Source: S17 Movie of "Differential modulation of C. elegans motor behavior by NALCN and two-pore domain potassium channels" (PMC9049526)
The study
The authors use genetics and behavioural tests in the nematode C. elegans to ask how two-pore domain potassium (K2P, "TWK") channels and the sodium leak channel NALCN affect body posture and crawling. Forward movement is tested by gently touching the tail with a worm pick, backward movement by touching the head.

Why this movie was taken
It belongs to a set testing genetic interaction between two K2P genes. The worm carries a loss-of-function mutation in twk-2 and a presumptive gain-of-function mutation in twk-40 (from the text, mac505, an L159N change in the second transmembrane domain designed to make the channel hyperactive). It is the "Forward" recording; a separate movie covers backward movement. Single view of an animal on an agar plate with bacteria, with no fluorescent marker. No clock or scale bar is visible in the frames supplied; frame interval and playback speed are not stated, and whether the touch itself is in the clip is uncertain.

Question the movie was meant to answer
How does an animal with both mutations move in the forward test, and what are its body shape and bending like?

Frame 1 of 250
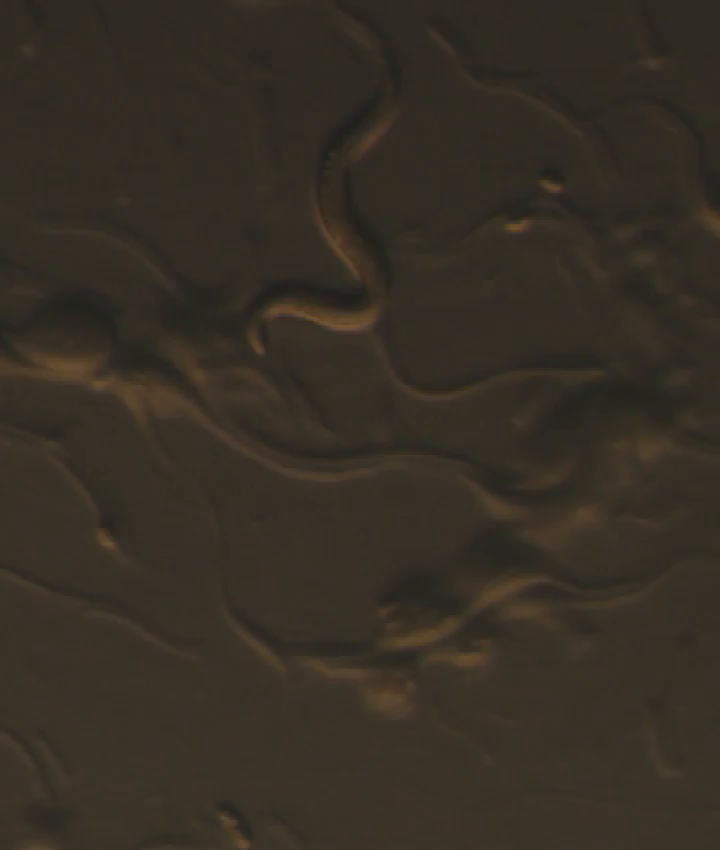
This system is the worm's crawling motor circuit. Touch receptor neurons in the tail normally excite forward command interneurons such as AVB and PVC, which drive B-type motor neurons. Cholinergic motor neurons contract muscle on one side while GABAergic neurons relax the opposite side, and the resulting bend travels from head to tail, pushing the animal forward. How easily these neurons fire depends partly on leak currents: potassium leaving through K2P channels quiets them, while sodium entering through NALCN depolarises them. A hyperactive TWK-40 should therefore silence the circuit and weaken movement and bending. Removing TWK-2 tests whether that silencing needs the second channel, either because the two act together or because losing one leak offsets the other.

At this moment the animal holds several alternating bends, with one end curled into a hook and a sharp turn about a third of a body length behind it, so its muscles are neither uniformly slack nor in whole-body hypercontraction. That suggests the motor circuit can still set opposing dorsal and ventral tone, though a posture held without movement would look the same. Sinuous grooves mark earlier crawling on this plate, but not necessarily by this worm. I cannot yet tell head from tail with confidence, and no touching pick is visible, so the movement itself remains untested.

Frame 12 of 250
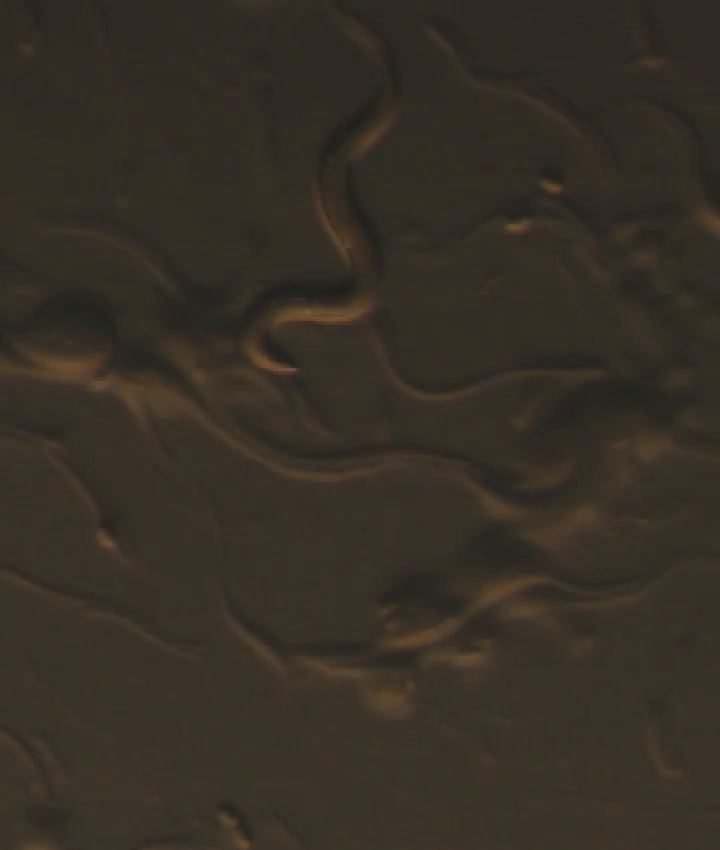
The worm's motor circuit is active: muscles near the hooked end contract on the inner side of the curve, and the animal probably feeds body into this bend as it creeps forward. Over these frames the hook deepens progressively into an open U and its tip sweeps round and advances, while an internal mark in midbody appears to shift slightly toward the same end. The sharp turn behind the hook also eases and moves inward, but the more distant body largely keeps its shape.

The hooked end is probably the head, because it leads the movement and the opposite end appears thinner. The deepening bend would then reflect head and neck motor neurons starting a forward wave, although a steering turn would look similar at this stage. Hyperactive TWK-40 has therefore not abolished bending in this twk-2 mutant. Whether losing TWK-2 restored that ability cannot be judged without the single mutant, and no touch is visible.

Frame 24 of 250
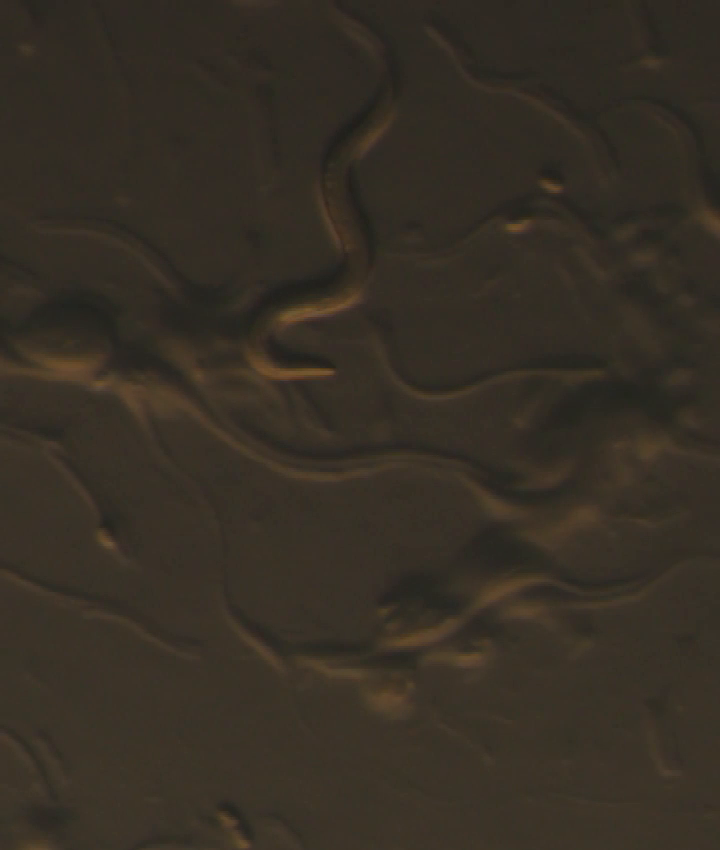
The worm is advancing slowly along its own length, and its forward wave is travelling backward through the body. The U-shaped bend stays almost fixed on the agar while the leading tip steadily extends beyond it, so the bend now lies farther behind the tip. Contraction on the inner side must therefore be passing to more posterior muscle. This favours forward propulsion over the steering turn I left open earlier, and strengthens the identification of the leading end as the head.

The sharp turn keeps opening and now lies close to midbody, so this older bend is passing backward too. Most of the tip's gain probably comes from straightening there: the tip advances by nearly one-tenth of a body length, while marks in the rear body shift headward by only one or two per cent of it. The rear body holds nearly the same path.

The newly extended head segment is nearly straight, with no clear opposite bend yet. B-type motor neurons are probably driving this propagation; it proceeds without a visible touch or burst of speed.

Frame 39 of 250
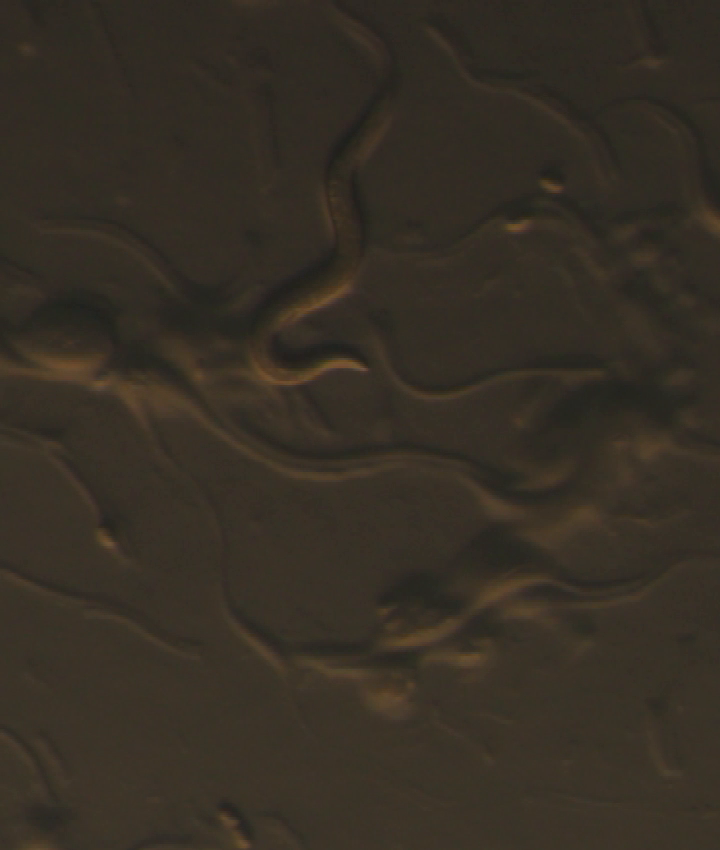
The head motor system has switched sides, giving this worm the opposite bend that was missing in the last note. The head first curls further toward the inside of the U. Its tip then levels out and swings the other way, leaving a shallow S in front of the U. Muscle on the previously relaxed side is probably now contracting as the other side relaxes, driven by alternating head motor neurons. The tip looks tapered, so I still identify it as the head mainly because it leads and swings actively.

The body keeps creeping forward while this happens: the U stays nearly fixed on the agar as the tip gains ground, and the midbody turn opens further. In other work, B-type motor neurons sense the bend ahead and pass it backward, which could explain this slow following.

The double mutant can therefore generate alternating bends despite the hyperactive TWK-40, though the new bend is still confined to the head.

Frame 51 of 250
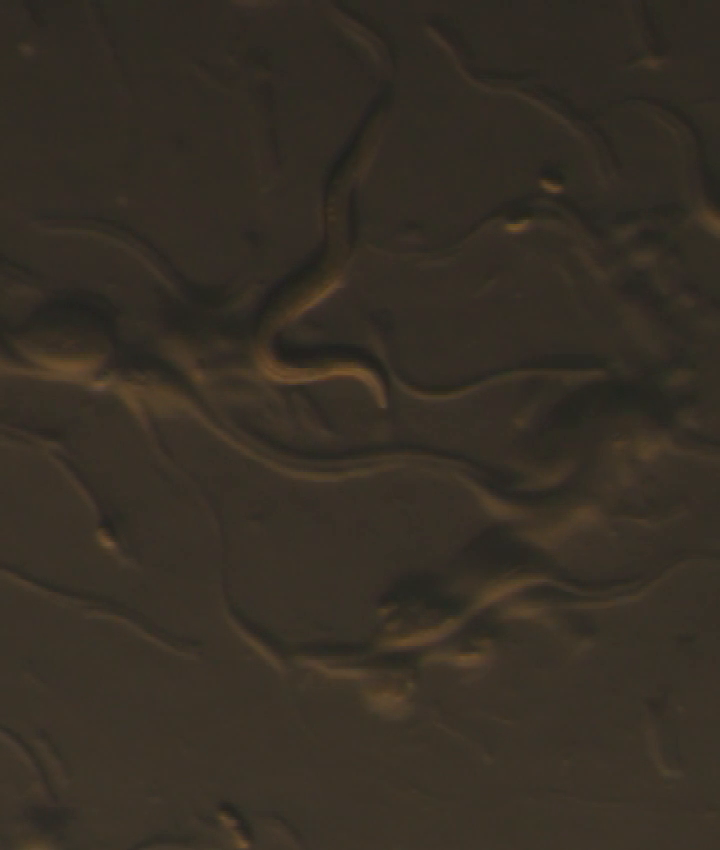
The head motor circuit is strengthening the opposite bend, turning last note's shallow S into a clear hook. The tip first pushes outward and then swings progressively toward the new side, so muscle on that side is probably still shortening while the opposing muscle relaxes. The sweep is smooth, with no pause or reversal, which suggests sustained drive from the head motor neurons.

Behind it, the U stays nearly fixed on the agar as more body extends past it, so the earlier bend still appears to pass to more posterior muscle. The new bend's peak moves forward with the head, however, so I cannot yet say that B-type motor neurons have relayed it backward. The rear body also appears to thin and may be vacating its groove, which would support whole-body advance, but the tail tip is hard to separate from the track.

This double mutant can therefore make deep head bends of alternating sign, while its travel remains slow relative to the head swing.

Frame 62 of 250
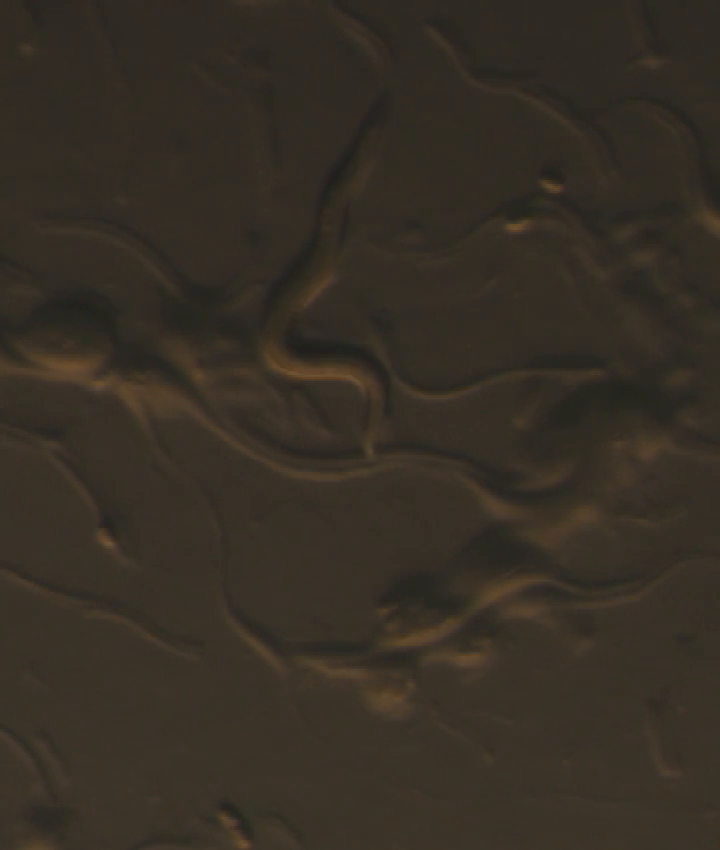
The worm is now passing its new bend backward out of the head. The head first tightens its hook, curling the tip back toward the body, then reopens as the tip pushes out, quickest at the end of the interval, and reaches a neighbouring groove. The outer curve behind it stays almost in place on the agar while body feeds through, so inner-side contraction must now involve neck or anterior body muscle. This gives the posterior relay I could not confirm last time, probably carried by B-type motor neurons. The reopening suggests that head muscle on the hooked side is relaxing, perhaps as the opposite side regains drive.

Farther back, the midbody kink has largely smoothed out, and a mark on the body wall shifts slightly toward the head. The tail end is still indistinct from its track. The double mutant therefore propagates bends of both signs, with slow forward travel and no visible touch.

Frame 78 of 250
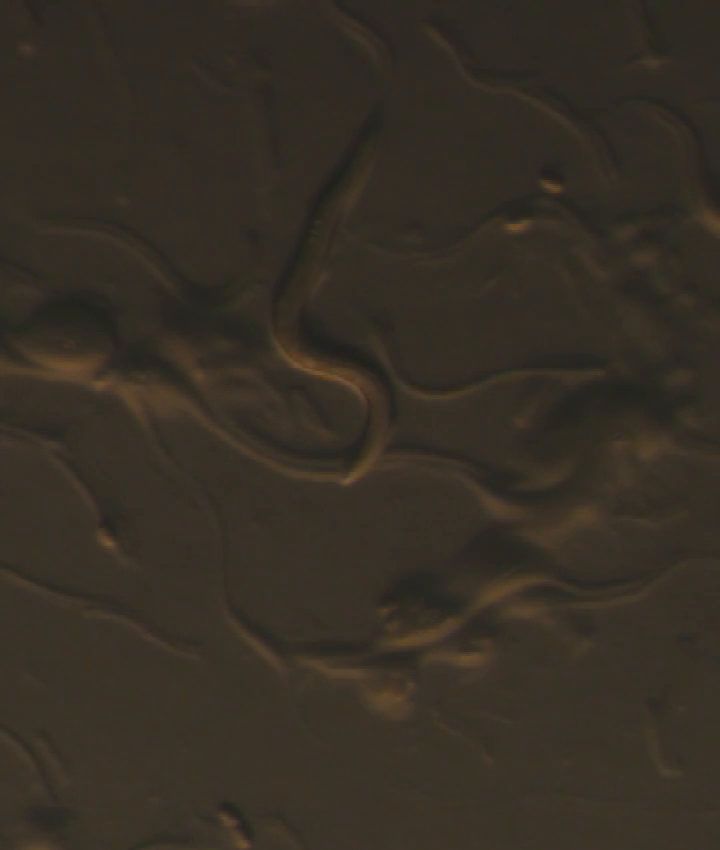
The worm keeps driving its head toward the same side while creeping forward. The tip first pushes almost straight ahead across the neighbouring groove, then curls progressively inward, turning the angular hook into a rounder, longer bend that now takes in the neck and anterior body. Muscle along the inside of this curve is therefore probably still contracting, as bend length is added at the front. The groove's edge could also be helping to guide the tip. This weakens my last note's suggestion that the opposite side was regaining drive: the reopening was probably a pause or partial relaxation within one long head bend.

Behind the head, the older opposite bend becomes less sharp but stays near the same place on the agar, and the body-wall mark shifts only slightly headward. Some of the tip's gain therefore probably comes from unbending, not only whole-body travel. The double mutant sustains deep, coordinated bends, but it advances slowly and its head has not switched sides again.

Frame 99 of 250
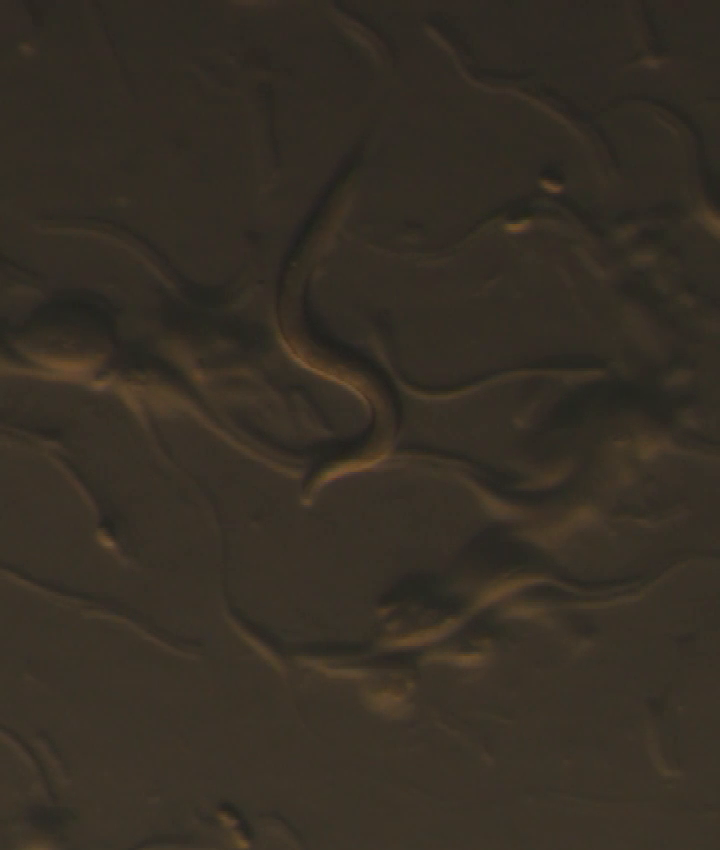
The worm's head motor system has switched sides again, starting a third bend while the two earlier ones pass backward. The head first keeps curling inward until its tip lies along the neighbouring groove. About two-thirds of the way through the interval the tip turns the other way, leaves the groove and forms a small opposite hook. Muscle on the outer side of the old curve is now probably shortening, and because the tip departs from the groove, the track is not simply steering it.

Behind the head, the anterior bend stays nearly fixed on the agar as body feeds through it. The older bend becomes rounder and spreads into the rear body, consistent with B-type motor neurons relaying it toward the tail. The thin rear end also draws forward, leaving its former position empty, and rear-body marks shift headward by about one-tenth of a body length, so this is whole-body travel and not only the unbending I emphasised last time.

The double mutant thus sustains repeated, deep head alternation with coordinated propagation, though its advance remains modest and no touch is visible.

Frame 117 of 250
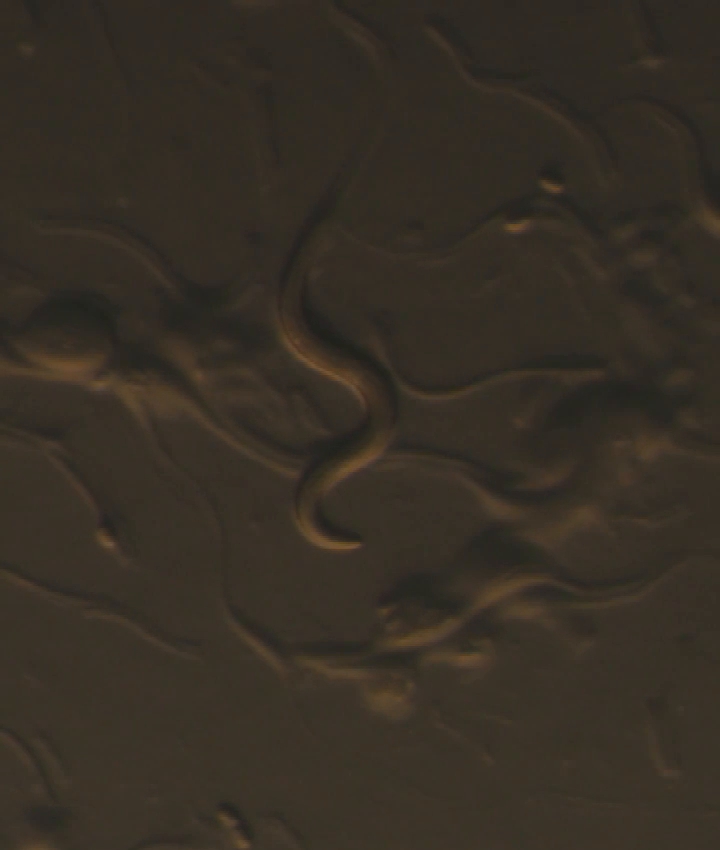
The worm's motor circuit is now coordinating the whole body: the head enlarges the third bend while the trunk slides forward through the two older ones. The tip first extends almost straight, then curls steadily inward, turning the small hook into a deep, rounded U that reaches the neck. Head and then neck muscle on the inside of this curve is probably shortening in turn, as the opposite side relaxes.

The clearest sign of travel is a small spot on the rear body that moves headward throughout, covering roughly one-seventh of a body length while the bends around it barely move on the agar. Per frame, this is the worm's fastest slide so far. The tail also draws in, leaving an empty groove. Each stretch of muscle must therefore contract and relax in turn as it passes these fixed curves, consistent with relay by B-type motor neurons.

The earlier doubt about unbending is now weaker, because most of the head's gain is matched along the body. The double mutant moves with an orderly, deep-bending forward wave; its true speed cannot be judged without a timescale.

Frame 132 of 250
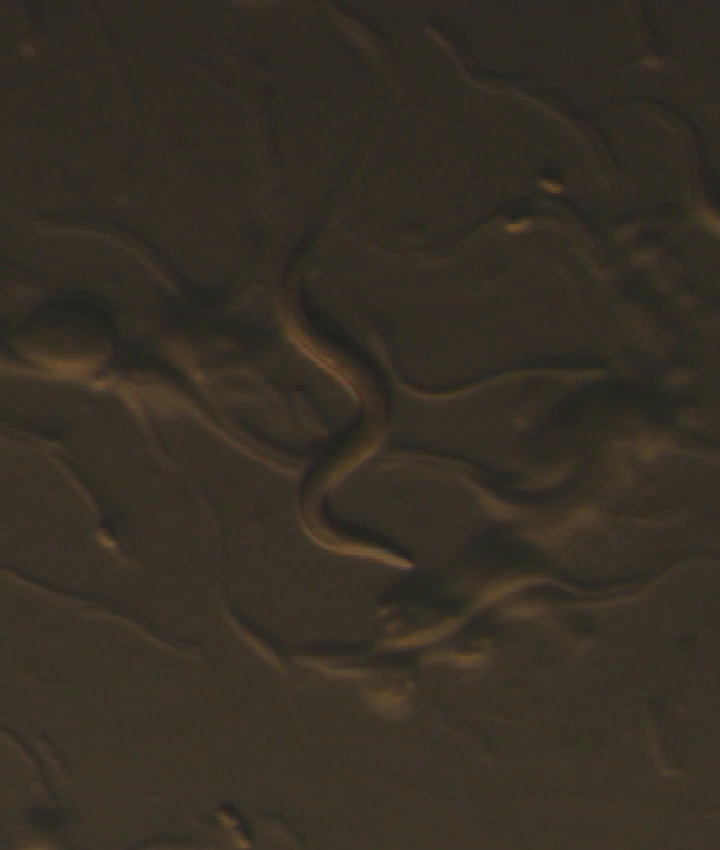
The worm's head motor system is ending the third bend and tries out the opposite side, without yet committing to a fourth. The head first extends with its tip still turned inward. Around mid-interval the tip levels, then dips the other way into a shallow hook, which flattens again so that by the end the whole head points outward nearly straight. Muscle on the formerly stretched side has probably begun to take over as the inner side relaxes, in keeping with alternating head motor neurons; the change is smooth, with no backing up.

The third bend stays close to its place on the agar but now lies farther behind the tip, so inner-side contraction has probably passed from the head into the neck and anterior body, as B-type motor neurons would relay it. The rear-body spot slides headward by about one-tenth of a body length and the tail draws farther out of its groove, which supports whole-body travel, although the bends flatten slightly and unbending must supply some of the head's gain.

Repeated alternation, still without a visible touch, shows that the double mutant's rhythm is sustained. What losing TWK-2 contributes remains untested here.

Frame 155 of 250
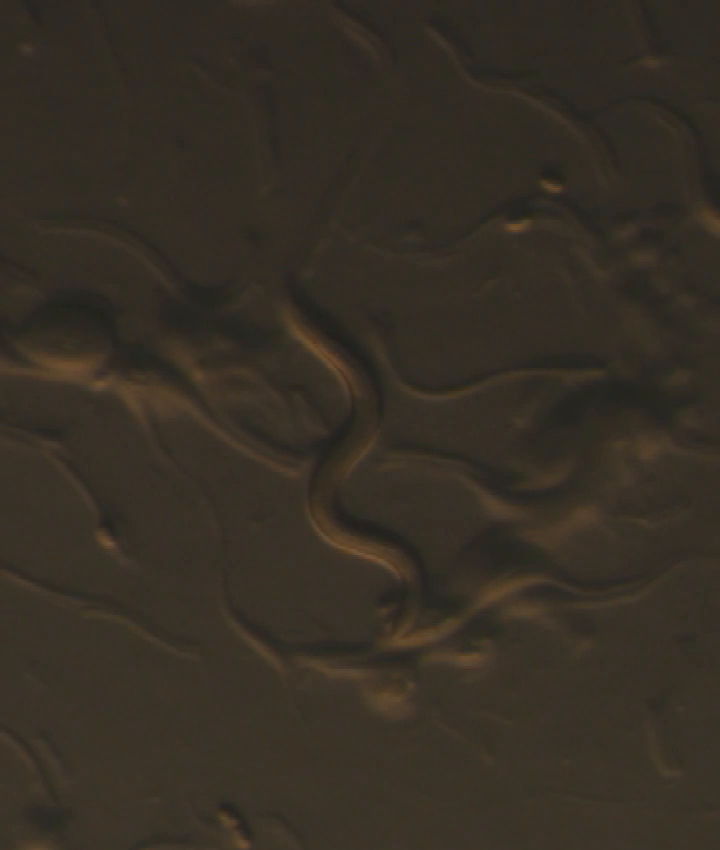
The worm's head motor system has now committed to the fourth bend and begun passing it into the neck. The head first straightens, its tip levelling back slightly. It then flips quickly to the new side and forms a small hook, which enlarges more slowly into a rounded curve as the tip pushes toward the neighbouring groove. Muscle on the inside of this curve is probably shortening from head to neck while the opposite side relaxes. The track may guide the tip late on, but the flip began before the head reached it.

The third bend stays near its place on the agar while opening somewhat, and the rear-body spot creeps headward by a little under one-tenth of a body length as the tail vacates more groove. That fits continued relay by B-type motor neurons with modest whole-body travel. The double mutant's fast head reversal and slow advance suggest that its low travel is not simply a failure to bend.

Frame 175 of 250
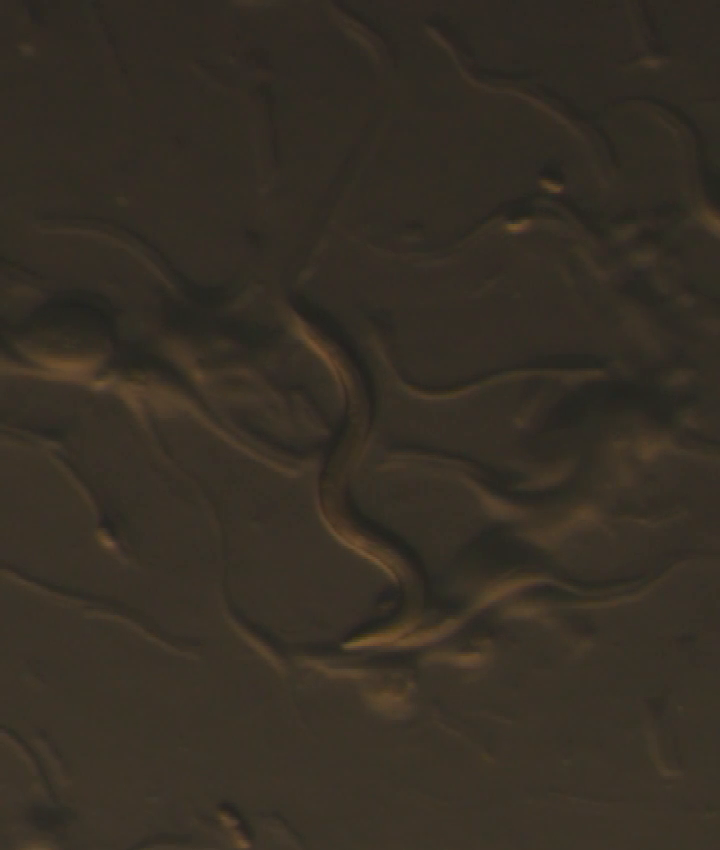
The worm is carrying its fourth bend from the head into the neck while the head pushes out along the neighbouring groove. After barely moving at first, the tip advances steadily, and the head lies nearly straight in the groove, with a tight neck bend behind it. Muscle inside that bend is probably still shortening while more anterior muscle relaxes, in keeping with relay by B-type motor neurons. The groove may now be guiding the head and helping to set its straightness, so this stretch says less about head motor drive than the earlier free swings did.

The two trunk bends remain in order but flatten slightly, each peak shifting toward the body's midline, while the tail draws in only a little. Marks on the trunk slide headward by about one-eighteenth of a body length, roughly half of the tip's gain, so unbending probably supplies much of the rest. The double mutant keeps a coordinated forward posture with no reversal or new head switch, but its advance remains small.

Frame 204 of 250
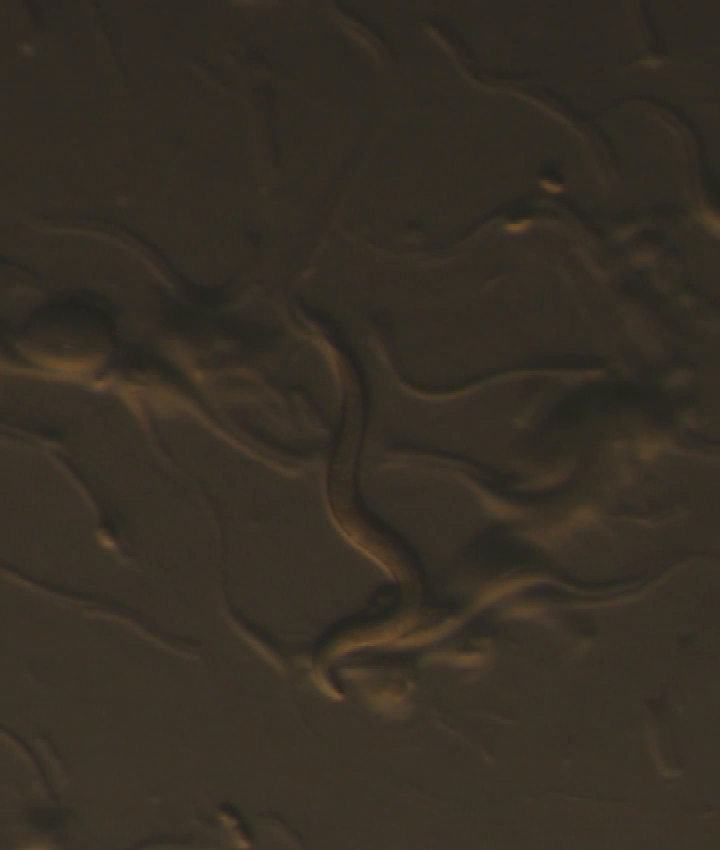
The worm's head motor system has switched sides again, starting a fifth bend while the fourth now sits farther back along the body. The tip first creeps along the groove with the head nearly straight. Late in the interval it flips quickly across the groove and curls into a hook, which then lengthens. Muscle on the outer side of the fourth bend is probably now shortening at the head. Because the tip crosses the groove instead of following it, head motor drive is evident again, although touching the groove junction could have influenced the timing.

The fourth bend stays almost fixed on the agar as more head and neck pass through it, consistent with relay by B-type motor neurons. The thin tail now occupies ground that thicker body held before, so the whole animal has advanced, but the trunk bends flatten further and unbending still supplies some of the gain. The double mutant keeps alternating its head bends, with modest travel and no visible touch.

